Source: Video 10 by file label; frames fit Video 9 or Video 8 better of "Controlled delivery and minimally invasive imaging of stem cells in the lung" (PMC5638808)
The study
The authors deliver mesenchymal stem cells (MSCs) through the airway in small liquid plugs, in gelatin tubes and in rat, pig and human lungs, and develop thin imaging probes to look at them in place.

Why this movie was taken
If it is a trachea video, MSCs labelled with 655-nm quantum dots (Qdots) were instilled into a rat trachea (about 3.4 mm wide), left 4–6 hours, then imaged with a GRIN-lens probe about 0.7 mm wide. The side-view version has a 45° micromirror to look straight at the wall. Red would then be Qdot fluorescence, the cell label; the display colour is not explained. The probe may move during filming. Single panel; no scale bar or clock is visible in the frames supplied, and the frame interval is not given.

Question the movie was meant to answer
Can labelled cells be seen in place through the probe, and how are they distributed over the imaged surface?

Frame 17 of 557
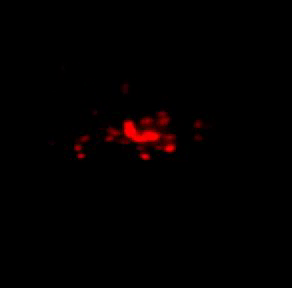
The system is probably the inner wall of a rat trachea carrying mesenchymal stem cells (MSCs) delivered 4–6 hours earlier. No open lumen lies ahead, unlike the same study's front-view trachea recording, and the labelled surface slides sideways, so this is most likely the side-view probe looking straight at the wall. As a liquid plug moves along an airway it leaves a thin film on the wall, and cells suspended in it can settle onto the surface. In culture, MSCs attach through integrins and begin to spread within hours; in a living airway, mucus and beating cilia would hinder that attachment. The MSCs were loaded with 655-nm quantum dots, which cultured MSCs hold mainly in early endosomes after about 6 hours (PMC5480321), so the signal marks where label sits. It does not report survival or firm adhesion, and dots released by dying cells or taken up by host cells would look similar. The unlabelled epithelium stays dark.

The labelled material is distributed unevenly. While the scene rests, the most intense patch shows a rod-like and a broader lobed body, probably several MSCs close together, with some thirty weaker spots around it, probably single cells or small groups. By frame 17 the whole population is shifting, and motion smears the patch into one bent clump and hides the weakest spots. The dark surroundings could be bare wall, wall the probe does not reach, or signal below the display floor. Moving together does not show that the cells are anchored.

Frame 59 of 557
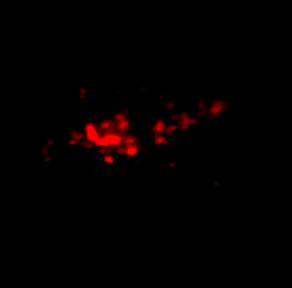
The labelled MSCs are holding their arrangement while a new stretch of wall comes into view. The bent clump and its satellite cells shift together in near-equal steps with near-stops between them, each step about a twelfth of the visible field, and they keep nearly the same spacing. These cells are not drifting independently or crawling. The probe has most likely been moved along the wall step by step. A mucus sheet carried by cilia could also move cells as a group, and movement alone cannot prove adhesion.

Beyond the clump, a gap gives way to a straggling row of labelled spots, so the patchiness continues along the surface. This would fit cells settling unevenly from the liquid film. The pair past the clump brightens as it nears mid-field, while the trio on the other side fades near the edge. Position in the field is therefore another cause of weak signal, alongside Qdot load and focus.

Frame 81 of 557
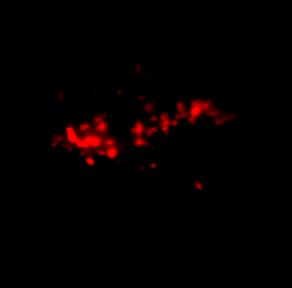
The labelled MSCs keep the same arrangement on the surface, and the straggling row now leads into a second dense group, an arch of label with a fainter tail beyond it. The deposit therefore alternates between clumps and sparse stretches. That would fit cells being left unevenly by the liquid film or sticking together before they settled, but the final pattern cannot separate these. The whole population shifts a little, nearly pauses, then moves faster near the end, again most likely because the probe is being stepped along.

During the pause the cells sharpen together, and the bent clump separates into at least two bodies, a rod-like one and a broader one, with smaller spots around them. They smear along the direction of travel and merge as soon as movement resumes, so this is motion blur, not cells parting or joining. The rod could be one elongated cell or several in line; without a scale or a membrane marker, its shape is not evidence of spreading.

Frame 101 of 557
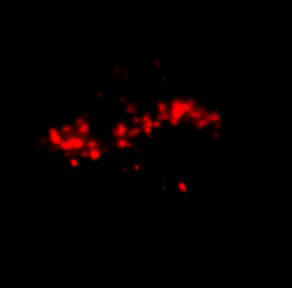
The labelled MSCs keep their overall arrangement, and a second brief pause shows that the straggling row contains many small, separate deposits. They are probably single cells or small groups, though label debris would look similar. The broad body in the first clump also shows lobes, as expected if several cells lie close together. Everything then smears along the direction of travel and merges again as movement returns, so no cells have joined or split; counts from the moving views would be too low.

The population creeps at first, then shifts faster late in the interval. Faint spots on one side of the band move somewhat farther than the rest, a graded difference that fits a curved wall at varying distance from the probe, or lens distortion, better than individual crawling. Mucus sliding remains possible. The tail of the second group brightens as it moves inward, with faint label appearing beyond it, which supports field position as one cause of weak signal. Nothing here tests adhesion.

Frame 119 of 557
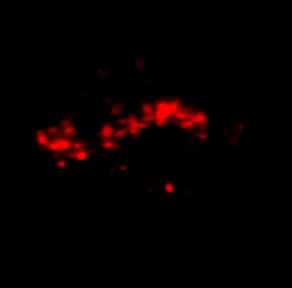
The labelled MSCs remain a fixed pattern on the surface: they nearly stop for most of this interval, then shift together faster at the end. Both clumps and the lone bright deposit move almost equally, while the faint deposits on the far side travel up to about a third farther. This stop-and-go motion fits a probe moved in steps, although mucus carrying the cells remains possible.

During the pause, the row linking the clumps resolves into separate deposits, probably single cells or small groups. They smear along the direction of travel and merge as motion resumes, so the repeated sharpening and merging is motion blur, with no sign that cells joined or split.

The end of the second group's tail brightens as it moves inward, and two faint deposits appear beyond a gap. The uneven coverage therefore continues, but attachment and viability remain untested.

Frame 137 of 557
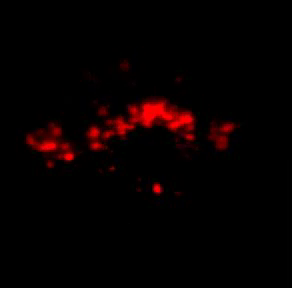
The labelled MSCs still behave as one fixed deposit, and a third group now joins the patchy sequence. The two faint deposits beyond the gap brighten into a compact, branched group of at least three parts, probably several cells close together. They brighten as they move inward, while the first clump dims toward the opposite edge. These opposite changes suggest that illumination or light collection falls off toward the edge, rather than that the cells gain or lose quantum dots.

The groups shift together, nearly stop, then move again with their spacing kept, which fits repositioning of the probe; sliding mucus remains possible. During the pause, the row separates into small deposits and a faint pair appears beside the lone bright one. They blur again as motion resumes, supporting motion blur. Many deposits look elongated across the direction of travel during the pause. Residual motion would stretch them the other way, so this probably comes from the optics and is not evidence that cells have spread.

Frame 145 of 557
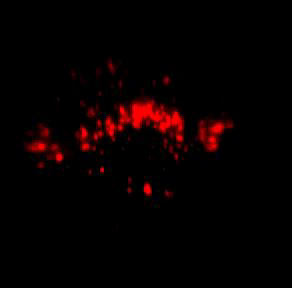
The labelled MSCs keep their fixed arrangement as the shared shift slows almost to a stop, and what looked like haze around the second group proves to be scattered label. Its faint tail separates into several discrete spots, the row linking it to the first clump breaks into many small ones, and more weak spots emerge on the far side. They become visible in place and almost together as movement ends, so they are newly resolved rather than newly arrived cells. Dense cores with sparse surroundings would fit clumps and single cells settling from the same liquid film, though the smallest spots could be cell fragments or released quantum dots.

The sharpening is strongest at mid-field, while the first clump stays soft even as it stops, so the edge of the view is optically softer, perhaps because the wall curves out of focus. The far-side spots again travel farther than the main band, a graded shift that fits perspective on a curved wall better than crawling cells, but adhesion remains untested.

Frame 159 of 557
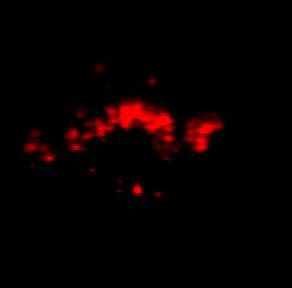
The labelled MSCs stay almost still for the first half of the interval, then shift together at increasing speed, with no cell leaving or joining the pattern. The bursts of movement so far come about 20 frames apart and carry the deposit nearly the same distance each time. In excised rat trachea, particles carried by mucus move at widely varying speeds and directions (PMC6662859), so this regular lockstep strongly favours a probe advanced in steps over mucociliary clearance. The far-side spots again travel farthest, as expected if they lie at a different distance from the probe.

The second group's tail loses its separate spots only as motion builds, becoming a faint haze, and the lone bright deposit changes from elongated to rounder. These cells have not died, spread or released label: motion blur drives these repeated changes. The first clump stays soft even at rest because it lies near the edge of the view. The weakest deposits drop below detection during movement, so the pauses give the fairest census: dense clumps amid many probable single cells. Firm attachment remains untested.

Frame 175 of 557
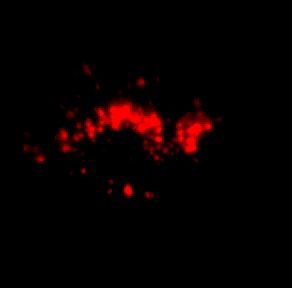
The labelled MSCs stay fixed relative to one another, and the stretch between the second and third groups proves to be seeded rather than bare. As the shared shift slows to a near stop, the second group's tail separates into many small deposits that continue, more sparsely, to the third group. They persist through the pause and soften when movement resumes, so they were resolved rather than newly delivered. This corrects my frame 119 reading of an empty gap: coverage here varies in density, as might happen if one liquid film left both clumps and scattered cells. The smallest deposits could be lightly loaded MSCs, fragments or released quantum dots.

During the pause, separate deposits elongate in broadly similar directions, which points to lens astigmatism more than cell spreading. The far-side spots again travel farthest and the deposits nearing the edge dim, supporting a moving probe and uneven light collection. Attachment and viability remain untested.

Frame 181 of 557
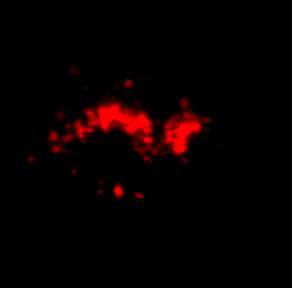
The labelled MSCs still behave as one fixed deposit, moving together through the middle of another step, quickest around mid-interval and easing slightly by the end, with no cell leaving its neighbours. The far-side spots again travel farther than the lone bright deposit, while the second and third groups fall between them. This graded shift fits a probe moving past a curved wall, or lens distortion, better than cells crawling.

The seeded stretch between the two groups fades to haze as the shift peaks, then partly resolves into spots again as it eases, so sharpness follows speed even within one step. The label has neither dispersed nor reassembled. Weak deposits at the exit edge disappear, while satellites beside the third group brighten as they move inward, again pointing to uneven light collection rather than changing Qdot load. Attachment and viability remain untested.

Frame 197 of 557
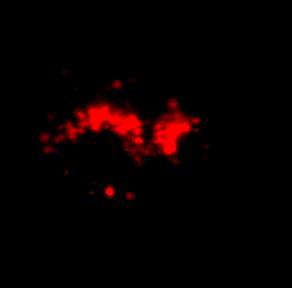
The labelled MSCs remain one fixed deposit, and during another near-stop the third group shows a looser structure than before: a dense core with a fringe of small, separate deposits on the flank facing the second group. The seeded stretch between these groups also resolves into many spots, and the weak companion of the lone bright deposit becomes two. This graded density fits clumped and dispersed cells left by one liquid film, although the smallest spots could be fragments or released quantum dots.

The shared shift slows early, creeps, then speeds up at the end, when the spots merge into haze again without cells joining. The gaps being lost are wider than the shift from one frame to the next. Each moving frame looks smeared over about half a step, as a long exposure or frame averaging would produce, which is enough to close them. The lone deposit widens along the travel and its faint ends across it are lost, so its rounding is not a change in cell shape. Attachment and viability remain untested.

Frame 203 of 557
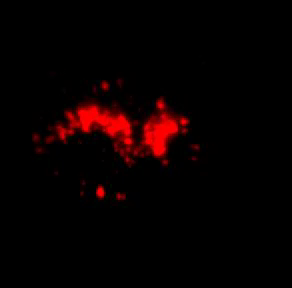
The labelled MSCs keep their neighbours while the shared shift slows toward the end, and the third group's outer flank now shows separate satellites. One compact deposit has a weaker partner beside it, and a fainter pair farther out brightens as it moves inward. Coverage therefore thins outward from this dense core, which would fit clumped and scattered cells left by one liquid film, although the weakest spots could be fragments or released quantum dots.

As motion slows, the haze between the second and third groups separates again into many spots in place, so no new cells have arrived. The lone deposit becomes longer across the direction of travel, which fits a recurring optical change better than cell spreading.

The far-side spots again travel farthest, while the pair at the leading edge moves least and draws closer to the second group. "Fixed" in my earlier notes was too strict: apparent spacing shrinks near the edge, probably through lens distortion or wall curvature rather than migration. Adhesion remains untested.

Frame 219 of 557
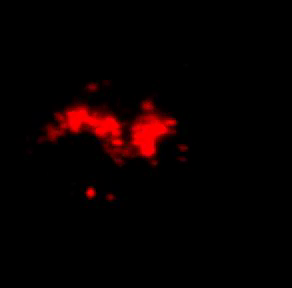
The labelled MSCs show no independent movement, and a near-stop gives the clearest view yet of how the third group is built. Its flank facing the second group separates from the dense core as a lobed strip, and the seeded stretch between them resolves into a dozen or more deposits. This fits a packed aggregate with less crowded cells around it. MSCs in stirred suspension form aggregates with high cadherin expression (shown for rabbit MSCs, PMC6669002), so clumping before settling is possible, but uneven drainage of the film could leave the same pattern.

The shared shift then resumes and accelerates, and these parts merge while faint exit-edge deposits vanish. Several satellites, lengthened across the direction of travel during the pause, now stretch along it, while the lone deposit rounds up. That reversal is motion blur added to a resting elongation that probably comes from the optics, not cell spreading. Attachment and viability remain untested.

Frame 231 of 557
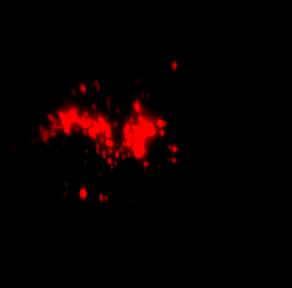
The labelled MSCs come to rest as one population, and the stillness that follows shows sparse seeding beyond the dense groups. The shared shift slows over the first half and almost stops, while the seeded stretch separates into individual deposits and weak spots emerge on the far side of the gap between the second and third groups. They appear in place, so they were resolved rather than delivered. An isolated far-side deposit also brightens near the edge, first as it moves inward; its final gain comes with little movement, so sharper imaging probably helps. It could be a single MSC or a small clump.

During the pause, no deposit detectably crawls or drifts. Moving cilia would be expected to carry loose cells, so this fits cells held on the wall, but also stationary mucus or inactive cilia, and the time spanned is unknown.

Satellites return from lengthening along the travel direction to lengthening across it, which strengthens the motion-blur reading at frame 219 and again argues against cell spreading.

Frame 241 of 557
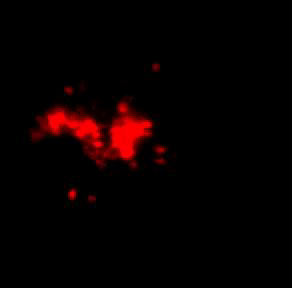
The labelled MSCs stay together as one population when the pause ends, shifting slowly at first and several times faster over the last few frames. No deposit lags behind or breaks away, so nothing suggests cells being shed or crawling. Far-side deposits travel farthest and the second group's outer tail least, again fitting a moving probe and a curved wall or lens distortion.

The third group seems to absorb its lobed strip and nearest satellites, and the seeded stretch turns to haze. These cells have not visibly merged: the changes arise together across the deposit, in step with the rising speed, and repeat earlier reversible ones. The isolated far-side deposit is most smeared along the travel as its shift nears its fastest, then becomes more compact and brighter as its shift begins to ease at the end. It dims while moving inward, showing that blur can outweigh field position, so its signal does not report a change in Qdot load. Adhesion and viability remain untested.

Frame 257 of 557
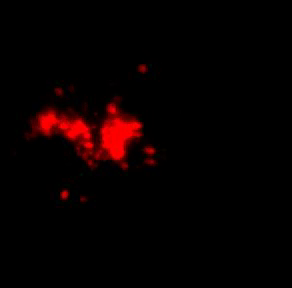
The labelled MSCs again come almost to rest and then move off together, with no cell crawling away or being shed. The shared shift slows early, nearly stops through mid-interval and speeds up only at the end, without reversing. Breathing would be expected to rock the wall back and forth; these one-way steps, nearly equal in size and timing since the start, fit a probe advanced along the wall much better than breathing or bursts of sliding mucus.

At rest, the seeded stretch separates into a dozen or more deposits and the third group's outer flank shows small lobes, while its core remains solid. That core is probably a cell aggregate, but saturated signal hides its cell number, so the resolved spots give only a minimum census.

The isolated far-side deposit brightens and lengthens across the direction of travel, then dims and rounds as movement resumes. Qdot load is unlikely to change so reversibly, so this is movement-linked blur. Adhesion and viability remain untested.

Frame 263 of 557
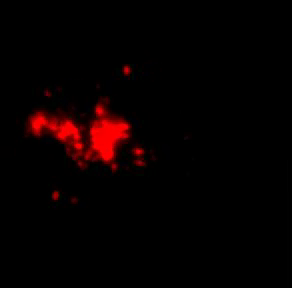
The labelled MSCs still travel as one population, through the fast part of another step and slower in the last frames, with no cell shed or crawling away. The isolated far-side deposit travels over one and a half times as far as the lone deposit, and the third group falls between. A mucus layer sliding faster on one side could give such a gradient, but the size of the step also depends on where a deposit lies along the travel: the lone deposit's own steps shorten as it nears the exit edge, and different cells passing the same place shift by similar amounts. That ties the gradient mainly to the viewing geometry, a curved or tilted wall or lens distortion.

The far-side deposit dims and broadens along its path during the faster phase, then turns compact and bright as movement eases, while the seeded stretch separates into spots again. This supports movement-linked blur and argues against a change in Qdot load or cell shape.

Very faint specks emerge beyond the third group's satellites. They may be sparse label entering view, but are too near the detection limit to call cells. Attachment and viability remain untested.

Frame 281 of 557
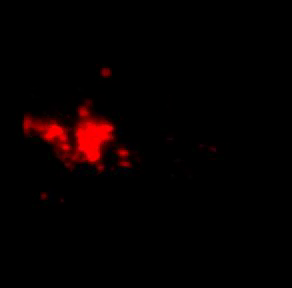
The labelled MSCs rest almost motionless as one population for most of the interval, then move off together, fastest at the end, with no cell crawling away. During the pause, very faint specks well beyond the third group become discrete points. They later shift with the population, and two farther specks enter mid-field, the outer one brightening. I was too cautious about these specks at frame 263: they are reproducible, sparse label on the same surface, although they could be lightly loaded MSCs, fragments or released quantum dots. The dense aggregate therefore gives way to scattered label, not bare wall.

At rest, the third group's outer satellites split into several deposits with a faint row beside them, and its core gains a lobed margin, as a packed aggregate would. These details merge and the isolated far-side deposit dims and broadens once movement resumes, again fitting movement-linked blur. The trailing label ends in a straight cut, so those cells are leaving the field rather than detaching. Adhesion and viability remain untested.

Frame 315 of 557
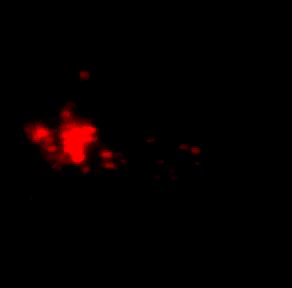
The labelled MSCs move as one population, rest through mid-interval, then move again, and the rest shows that seeding reaches well beyond the dense groups. About a dozen weak deposits appear in place, ahead of the third group and on both sides of the band. None visibly crawls or drifts, so they were resolved, not delivered. The end of this rest is one image held for several frames, followed by an abrupt restart, so the length of the pause says nothing about how firmly cells are held. The scatter is now wider and more numerous than a few specks. A liquid film wetting a broad area, with cells concentrated where it pooled or where they clumped, could leave this pattern; the weakest deposits may instead be fragments or released quantum dots.

The third group's flank separates into narrow bodies with dark clefts, as in a packed aggregate, but its core stays saturated. Many deposits share the same slight tilt, favouring astigmatism over spreading. As motion resumes, most weak deposits fade, yet an outer pair ends brighter farther inward, while the lone deposit nearly vanishes near the edge. Position therefore still affects signal; attachment and viability remain untested.

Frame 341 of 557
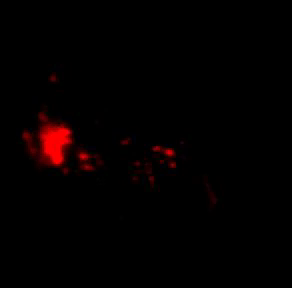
The labelled MSCs move, rest and move again as one population, and the rest shows that the outer scatter includes lines as well as points. As the shared shift slows early, weak deposits appear in place on both sides of the band, and one narrow streak stands out among neighbours near the outer pair. A larger, fainter streak then enters at the edge where new wall comes into view. Both lie across the direction of travel, so motion has not drawn them out. Optical astigmatism may tilt the small deposits, but these streaks are much longer than their neighbours. They could be rows of cells, or label caught in a mucus strand or surface fold; a single stretched MSC cannot be judged without scale.

At rest, the third group shows a small rounded body on its margin, probably a cell or small clump, which merges again as movement restarts. Outer deposits blur as the shift peaks and partly resharpen as it begins to ease, so motion blur again accounts for the change. Attachment and viability remain untested.

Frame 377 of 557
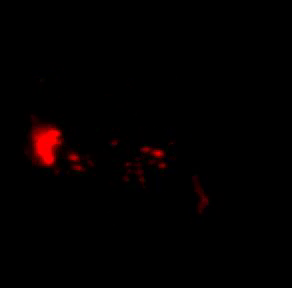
The labelled MSCs finish a short shared shift, rest as one population for almost thirty frames, then move off together, with no cell visibly crawling or drifting during the rest. This pause lasts about twice as long as most earlier ones, as if one regular step were skipped. The images differ slightly throughout, so this is a live view rather than one held frame. Cilia would be expected to carry loose cells, so stillness would fit held cells, stationary mucus or inactive cilia; with the frame interval unknown, it is weak evidence for adhesion.

At rest, the inner streak breaks into a line of spots, favouring a row of cells or label along a fold or mucus strand over one stretched MSC. The outer streak stays continuous, shows a bent, forked end, and ends brighter farther inward. Label trapped in mucus is a plausible source. An arc of faint specks also appears on the far side, then fades as motion resumes.

The third group now nears the exit edge, and the faint satellites on its trailing side sink into haze as movement restarts. They dim with blur and edge position, and nothing shows that these cells detach.

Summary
MSCs carried in a liquid plug can be left on the airway wall in the trailing film, then settle singly or in clumps. Here, quantum-dot signal, probably from such cells on a rat trachea seen through the side-view probe, forms a patchy deposit that crosses the view. A bent clump with satellites is present at frame 17. An arched second group follows by frame 81, and a third enters by frame 137, becoming the dense core seen at frames 197–257. By frames 315–377 coverage thins to scattered spots and two streaks. Later the outer streak brightens into a narrow neck with a saturated bulb (frames 390–470), two compact deposits enter on the far side (440–470), and sparse spots remain at the end. The population advances one way in near-equal steps, usually about 20 frames apart, about two field widths in all. This regular lockstep strongly favours a probe moved along the wall over mucus transport or breathing. Graded spacing changes follow position in the view. Merging and separation follow speed closely, so they are motion blur; slow brightening and dimming follow field position. Neither reports cell fusion, spreading or label loss. I saw no cell crawl, divide or detach.

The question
The movie answers it partly. Discrete label is visible through the probe, and its distribution is clearly uneven: a clump with satellites (frame 17), linked groups with scattered spots (frames 137 and 197), a dense core (frame 257), then sparse deposits and streaks (frame 377 onward). The dense groups together span about one field width. The pauses between steps, for example around frames 150, 190, 210, 230 and 350, resolve the most detail. Frames 304–310 repeat one image and add nothing. The movie cannot confirm that every spot is an MSC, because fragments, released dots or host cells that took up dots would look similar; in stem-cell co-cultures such transfer reached under 4% of neighbours (PMC3293847), but airway cells were not tested there. Saturated cores, strong fading toward the edge, an invisible wall and no scale prevent reliable counts or density. Viability and adhesion are untested, and the trachea itself is inferred.

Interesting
1. Dense cores grade into scattered deposits (frames 197–257). MSCs may have clumped before delivery, or the film may have pooled. I am confident of the pattern but not its cause. Compare dissociated with pre-clumped cells, image the suspension before instillation, and section the wall with nuclear and human- or donor-specific markers.

2. The row, second group and its tail curve around a nearly label-free area (frame 137, partly kept at 197). Because the curve travels with the cells, it is probably on the surface. A bubble, mucus patch or drying film edge could have excluded cells; this is a guess. Image the plug during delivery with labelled mucus and a tracer dye in the liquid.

3. One streak resolves into spots (frames 346–366), while another stays continuous and, farther inward, shows a rod joined to a saturated bulb (frames 390–470). Label may follow a fold or mucus strand, with a cell clump at one end. I am moderately confident that they differ from nearby spots, but not of their cause. Stain mucins, cell membranes and epithelium, then wash gently and re-image.

